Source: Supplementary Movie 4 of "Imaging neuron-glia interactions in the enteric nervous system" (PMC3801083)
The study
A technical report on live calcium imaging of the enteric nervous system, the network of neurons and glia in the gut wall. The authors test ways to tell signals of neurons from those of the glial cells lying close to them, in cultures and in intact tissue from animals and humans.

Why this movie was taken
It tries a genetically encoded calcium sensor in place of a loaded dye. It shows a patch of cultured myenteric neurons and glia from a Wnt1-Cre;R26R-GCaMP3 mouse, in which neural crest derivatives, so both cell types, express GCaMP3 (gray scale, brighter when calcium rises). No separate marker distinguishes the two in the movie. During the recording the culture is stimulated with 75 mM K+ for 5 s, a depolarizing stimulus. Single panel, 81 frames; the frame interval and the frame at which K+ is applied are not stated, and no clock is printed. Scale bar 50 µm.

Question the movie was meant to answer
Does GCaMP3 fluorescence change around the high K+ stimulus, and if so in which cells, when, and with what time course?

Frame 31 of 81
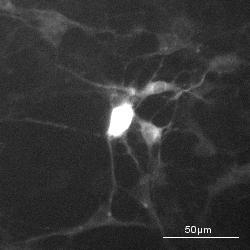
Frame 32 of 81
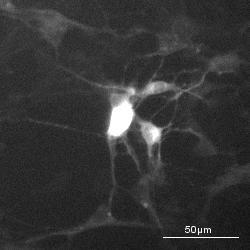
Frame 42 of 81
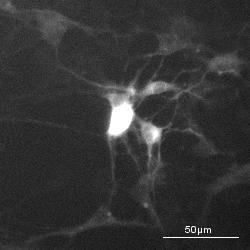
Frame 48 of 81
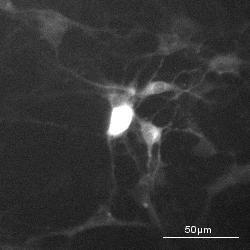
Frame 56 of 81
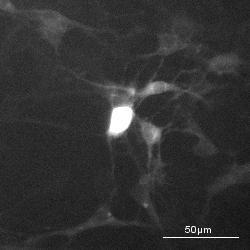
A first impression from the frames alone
The slender cell and its attached processes stay raised to the end while every other responder recovers. Seen: it rises almost together with the angular cell, yet at frame 81 it is barely dimmed and brighter than the neuron. The strip, bright spot and one outward process also persist, which supports their belonging to this cell. Inference: continued stored release, store-operated entry, weak extrusion, or a different cell type such as a small neuron or a precursor. It was almost invisible at rest, so the high signal is not due to high baseline sensor brightness alone.

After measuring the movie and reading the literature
One glial cell stays lit after potassium pulse
After a brief potassium pulse, one of four responding glial cells in a gut culture kept about three quarters of its calcium signal to the end of the movie while the others recovered, which the source paper already plots and comments on as a possible sign of disturbed calcium control or failing health.

The mechanism cannot be tested here: there is no second pulse, no removal of external calcium, no blocker and no marker of this cell. What can be tested is whether the slow recovery is real, and it is, in one of four delayed responders in a single recording. The slender body keeps 74% of its rise over the last five frames; the angular cell keeps 3%, the touching cell 7% and the far-right cell none. Matching the delay after each cell's own peak gives the same picture. The cell never saturates, does not move, and regions that do not respond return to their resting brightness, so display, drift and focus do not explain it.

The first reader's wording needs narrowing. The signal falls throughout, by about a quarter, so it recovers slowly and is not a fixed plateau. The attached structures mostly lose more than half: strip 40%, bright spot 33%, lower outward process 35% kept. The spot and some processes also rose at once with potassium, when the cell body did not. The authors' own Figures 2 and 4 show how a nerve fibre crossing a glial cell gives such mixed traces. Persistence therefore supports partial, not exclusive, ownership of these structures.

The delayed response starts in the strip, spot and bridge at frame 29, reaches the slender body at 30 and the angular body at 31, all far above noise. A body that ignores potassium and lights only after the structure beside the neuron fits a glial cell better than a small neuron. Continuing drive from the neuron is unlikely, since the slow fall does not steepen when the neuron recovers. Weak extrusion, failing health and sustained calcium entry remain open.

The finding is already in the source paper. Figure 5F to H is this recording; cell 4 falls from about 1.6 to about 1.44, the same retained fraction, and the legend attributes the slow downstroke to possibly perturbed calcium homeostasis or declining health. The nearest other paper opened reports glial activity outlasting neurons at network level in intact colon (PMC4639702).

None of the three other movies gives a clear second example, but none uses this stimulus, and the pixel test leaves a few percent of slow pixels in the ATP movie and more in the noisy DMPP movie, so uniqueness is not shown. New here are only the onset order and the retention gradient, in one cell and confounded by overlap. I score it as real and already reported.

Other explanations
A. Healthy glial sustained entry (35%, within the class above). For: capacitative entry in enteric glia is a known topic (Sarosi 1998, seen only as a reference title in PMC12478476). Against: 3 of 4 neighbours recover.
B. Weak extrusion or failing health (45%, within the class above). For: a single outlier, authors' own suggestion. Against: no morphological sign. Untested.
C. Small neuron or precursor (10%). For: some attached processes rise at f22 with potassium. Against: its body does not respond directly (+1.8 through f23-28, like the angular body at +2.4), and rises one frame after the strip. No marker.
D. Optical, focus, saturation or sensor artefact (5%). Drift, clipping, background and edge-strength checks are negative. An edge-strength measure over a region with a responding axon fell about 8% from f1-5 to the end, but the still regions largely do not.
E. Continuing transmitter drive from the neuron (5%). Against: the slender slope does not steepen when the neuron falls at f65-81; it becomes shallower.

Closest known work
PMC3801083 (opened): same cell, same trace, same comment; only the per-compartment retention and one-frame onset order are added here. PMC4639702 (passages opened): glial activity outlasting neurons, with a 20-30 s plateau or slow decay as a network average in intact Wnt1-GCaMP3 colon; differs in tissue, stimulus and scale. PMC5403822 (passages opened): delayed purinergic glial responses to neuronal activation; no slow-recovery cell in the passages. PMC12478476 (passages opened): review, glial calcium dynamics differ by region; cites Sarosi 1998, not opened. PMC8843750 (passages opened): nothing relevant in them.

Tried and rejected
Drift, saturation, background change and focus: rejected as causes. Swelling: half-max area falls from 206 to 177 px; because it is relative to a changing peak it is weak evidence. Early-component subtraction: raises strip and spot retention only to 51% and 44%, so the gradient is reduced but not removed. Continued neuronal drive: no steepening. Unmixing: one connected slender component including the strip, but patches on the clipped neuron are not trusted. Plateau search in three movies: no convincing match, but it did not exclude one in Movies 1 and 3. Searches gave nothing closer than the source.

